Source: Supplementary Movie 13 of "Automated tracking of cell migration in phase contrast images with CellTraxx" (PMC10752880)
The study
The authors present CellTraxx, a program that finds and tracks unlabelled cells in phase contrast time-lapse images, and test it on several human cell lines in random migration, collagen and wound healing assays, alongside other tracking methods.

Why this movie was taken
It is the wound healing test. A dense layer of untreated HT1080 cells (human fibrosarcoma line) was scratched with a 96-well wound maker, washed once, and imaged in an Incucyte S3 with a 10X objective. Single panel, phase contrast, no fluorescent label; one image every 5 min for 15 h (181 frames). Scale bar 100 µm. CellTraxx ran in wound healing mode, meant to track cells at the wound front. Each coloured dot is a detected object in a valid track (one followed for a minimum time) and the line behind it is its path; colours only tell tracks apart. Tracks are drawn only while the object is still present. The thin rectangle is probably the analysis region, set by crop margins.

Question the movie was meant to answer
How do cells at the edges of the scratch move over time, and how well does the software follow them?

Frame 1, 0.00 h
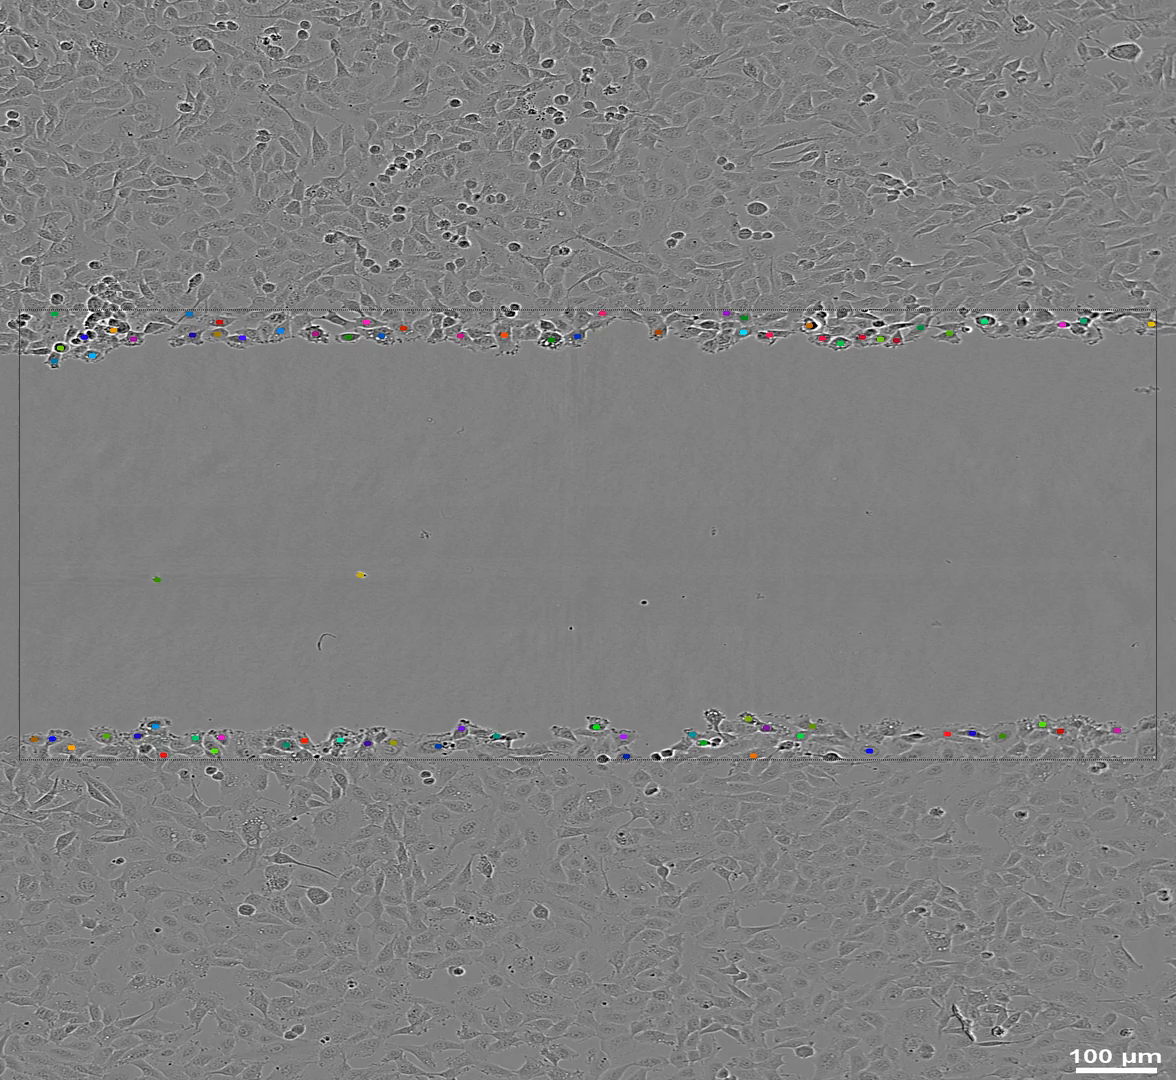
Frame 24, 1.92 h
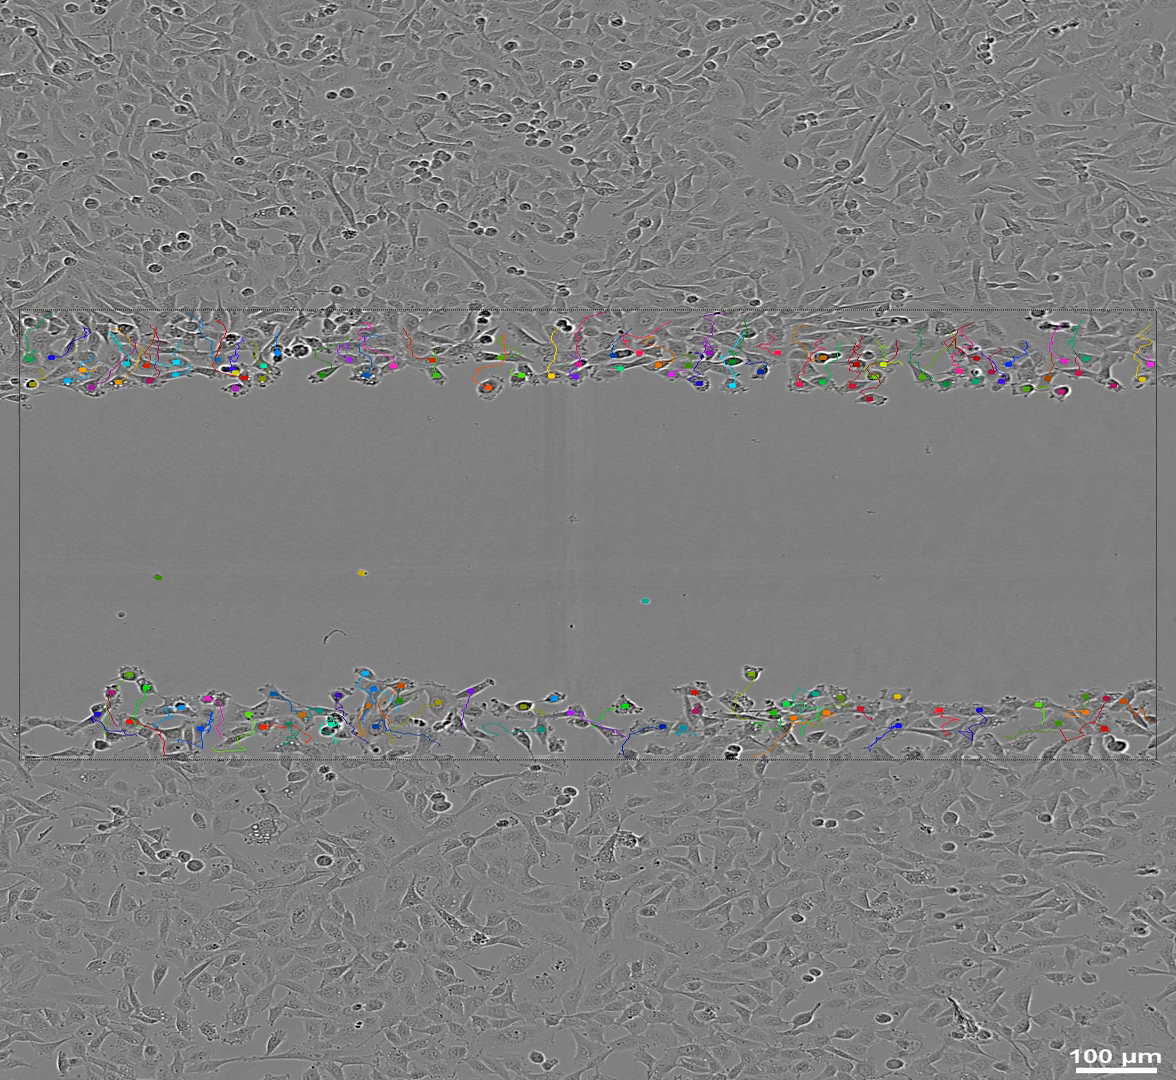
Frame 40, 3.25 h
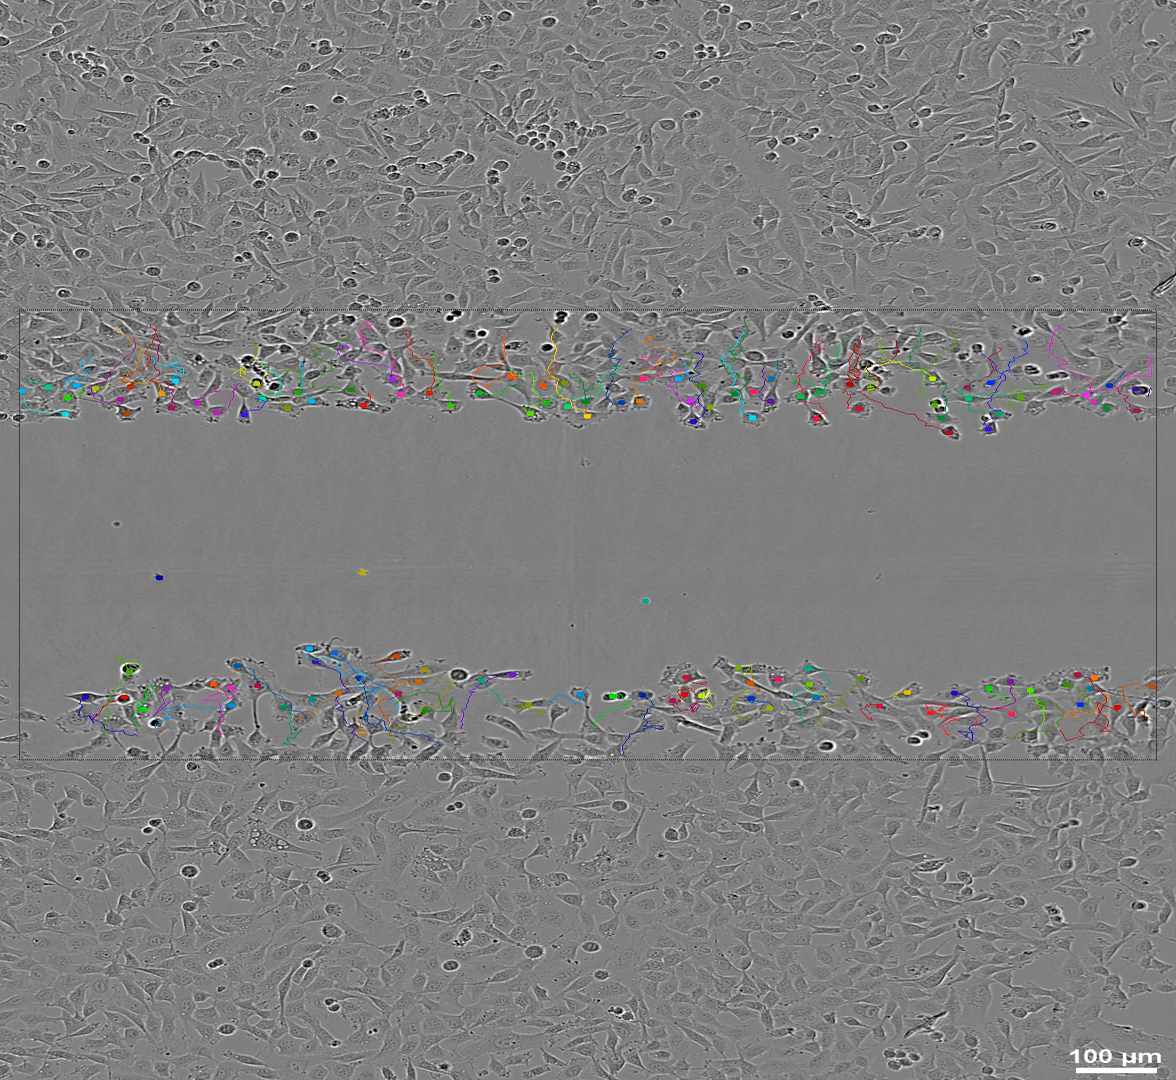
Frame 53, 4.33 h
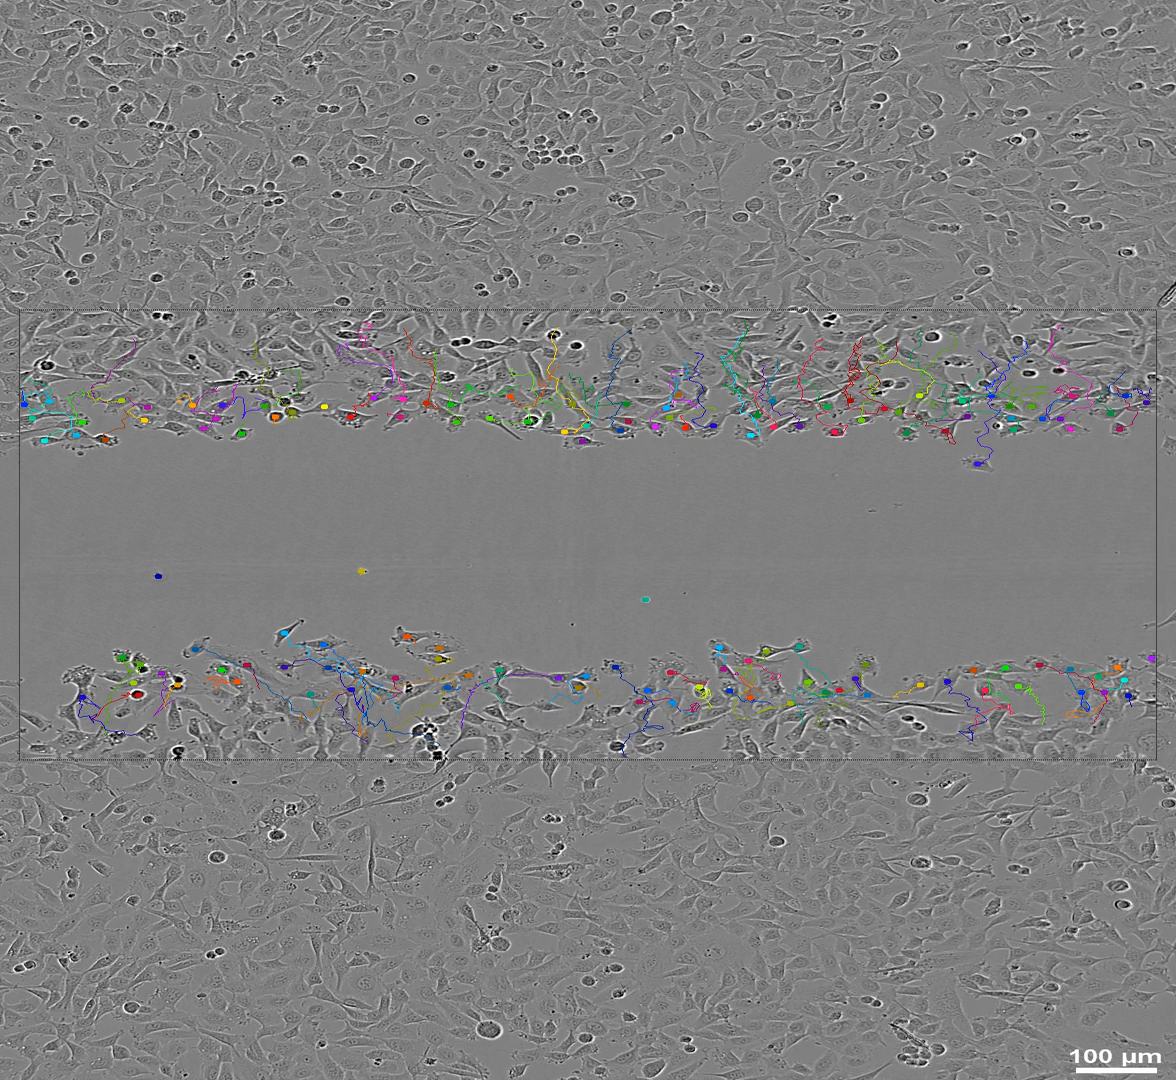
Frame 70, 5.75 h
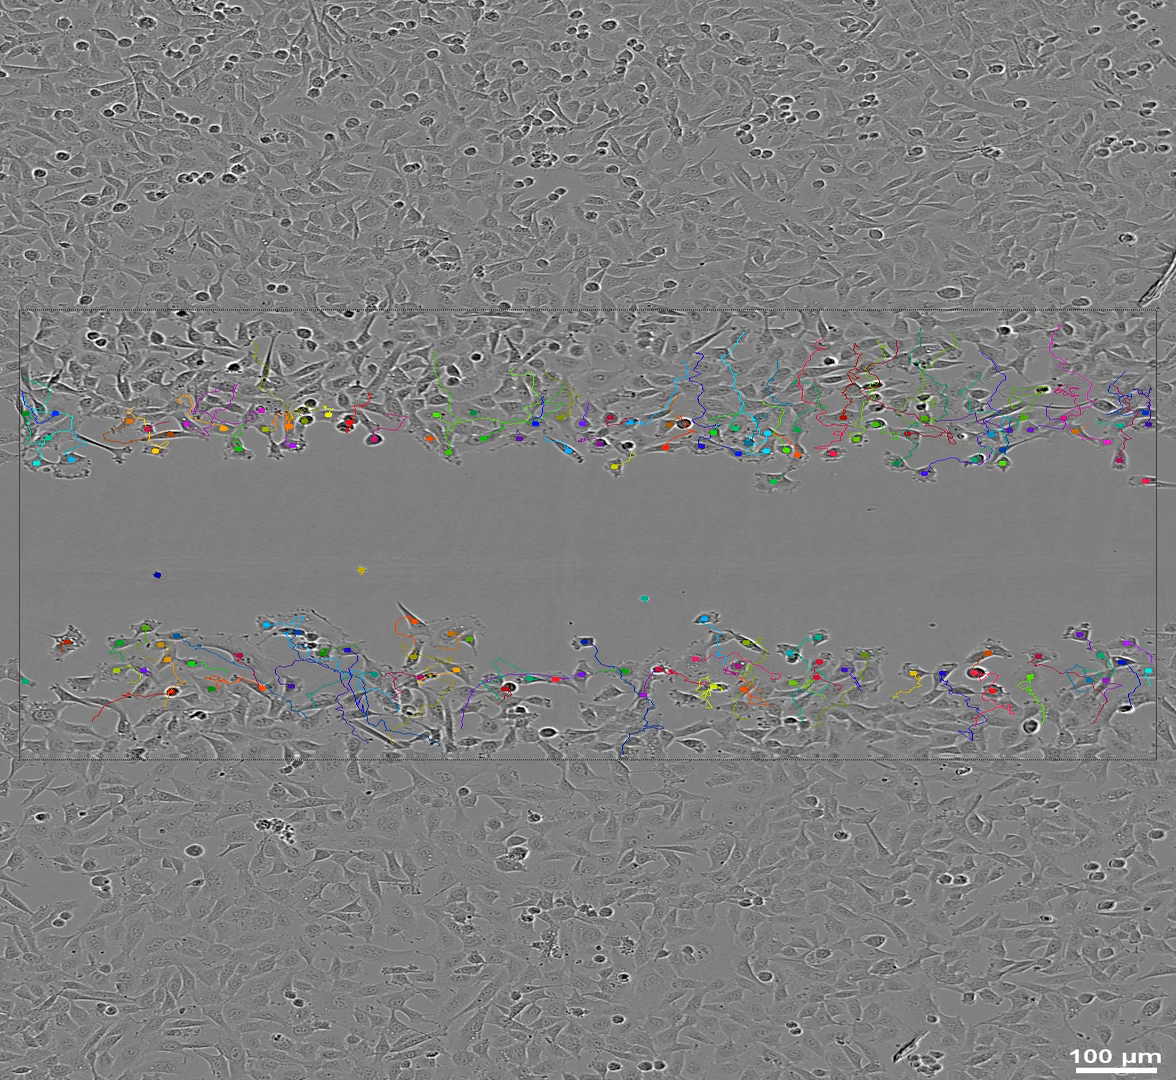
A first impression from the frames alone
Closure slows hours before contact, with loss of gapward direction contributing more than loss of speed. Seen: closure falls from about 35 µm/h per side in the first 2 h to about 20 by 6-8 h, while the gap is still over 200 µm and no opposing cells have met. My earlier track readings put the gapward share of displacement at about 0.8 early and 0.5-0.6 by 5-6 h, with a smaller fall in displacement itself. Contact between sheets cannot explain this. Inference: either a transient cue from wounding fades (injury signalling, or bunched edge cells relaxing), or crowding from behind drops as border cells disperse, so cells become random walkers at nearly normal speed. These predict different things: a clock after wounding, or dependence on local density.

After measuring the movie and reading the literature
Wound cells lose their aim before meeting
In one scratch of human fibrosarcoma cells, closure slows within the first hours, long before the two sides meet, because cells near the edge lose their common heading into the gap while their undirected wandering does not weaken.

What cannot be settled comes first: there is one HT1080 wound, with no density series, barrier gap or replicate, so the cause is untested.

When this sheet is scratched, cells at both edges stream into the gap. The first reader proposed that the stream weakens hours before the sides meet, mainly because cells stop aiming at the gap. The core claim holds, with smaller numbers. Closure per side falls from 24.7 to 16.6 um/h between 0-2 h and 4-6 h, when the gap is still 269 to 204 um wide, in 15 of 16 column blocks. The reader's 35 to 20 is not reproduced, and the gap at 6-8 h is 204 to 140 um.

I re-linked the program's dots into tracks. Hourly gapward drift falls from 21.4 to 12.0 um/h and gapward share from 0.73 to 0.49. Drift falls in 15 of 16 edge segments, share in 14 of 16, and both in 15 of 16 cells followed from the start. Scatter does not fall: along-edge change +1.4 [-1.3,+4.4], gapward -0.2 [-1.4,+1.5]. It is not strictly constant, because on the top side along-edge scatter rises by 5.6 [1.8,9.4]. The small fall in displacement is what losing drift alone predicts. Cells do not become sluggish; they lose a shared bias. Tracking depth, track age and front shape do not explain it. A second tracker shows it more weakly in what appears to be the same experiment (0.75 to 0.56-0.60).

Other cells limit the reach. In one movie, scratched unstimulated PC-3 keep a share near 0.7 for 8 h. In another, HGF-treated PC-3 fall to 0.42 by 4-6 h, then partly recover. This argues against a clock common to all cells, but with one well each it cannot separate cell line from cohesion.

Fading cue or relaxing edge? More holes behind the front go with less drift, yet adjusting for holes, protrusion and side leaves -1.28 of the -1.46 um/h per h trend. This went against my preferred density reading, although hole area is a poor proxy. I put edge relaxation at 45% and a fading cue at 35%.

The source paper pools velocity and whole-track directionality in Figs 7 and 8, and its supplementary figures hold no wound data. The slowing itself is known: PMC7991799 reports decelerating HT1080 and near-constant PC-3 closure. Time-resolved wound bias has been mapped in other cells. What is left as new is the drift-versus-scatter split in HT1080: a detail of known behaviour.

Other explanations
1. Fading wound cue (a clock), 35%. For: most of the time trend survives the void, protrusion and side terms. Against: scratched unstimulated PC-3 keep share near 0.70 for 8 h (1 of 1 movie), which argues against a clock common to all cells but not one specific to HT1080.
2. Contact between sheets: excluded for the first fall, complete with the gap at 269-204 um.
3. Front roughening: excluded by local-normal projection.
4. Track selection, fragmentation or deeper sampling: <10%; holds by distance from front, track age, cohort and second tracker.
5. Early respreading of retracted cells: contributory; drift goes on falling after 2 h (20.6, 18.0, 14.8, 12.2 um/h in the 1-2, 2-3, 3-4 and 4-5 h bins).
6. Sideways redirection at unchanged effort: possible on the top side only, where along-edge scatter rises.
7. Less push from the far sheet: not supported; top bulk flow stays 1.7-2.5 um/h to 14 h, a coarse estimate; local PIV failed.

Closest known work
NEAREST, PMC7991799 (opened): frequent scratch imaging of 10 lines. Same: HT1080 closure decelerates for several hours and becomes near linear from about 5 h, PC-3 closes at nearly constant rate, and HT1080 often sheds edge cells. Its 5-11 h HT1080 rate, 25.8 um/h, exceeds ours. Differs: edge position only in the passages read; its initial period was not analysed further. Left as new: only the split of the HT1080 slowing into lost drift and unweakened scatter.
PMC3435317 (opened): velocity toward the wound over time before first contact; roughly constant in untreated DA3, with distant cells accelerating under HGF. Same kind of measure, opposite outcome, other cells.
PMC4109844 (opened): time and distance maps of directionality in DA3 and MDCK wounds; HGF brings a backward wave of increased directionality. It already measures time-resolved bias, but does not report this loss in the passages read.
PMC12578354 (opened): separates directed, random and proliferative terms in MDA-MB-231 scratches by fitted equations, with time-dependent migration considered.
PMC5990758 and PMC4208362 (abstract openings only): density sets velocity in collective migration; front speed depends on motility and proliferation.

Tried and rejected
First dot detector missed most dots and was replaced. Checks returned nothing and were rerun in lighter form. Local PIV gave too few good matches. Local-normal projection, edge-distance strata, track-age strata and cohort failed to remove the effect. Strictly constant scatter was rejected for the top side. A clock common to all cells is not favoured, because PC-3 lacks the fall. PC-3 front segmentation was unreliable in the first HGF frame and near closure, so only tracks were used. Cells per area could not be counted reliably. Registering movie 14 to movie 13 gave a weak match (0.13), so their identity rests on legend and appearance.

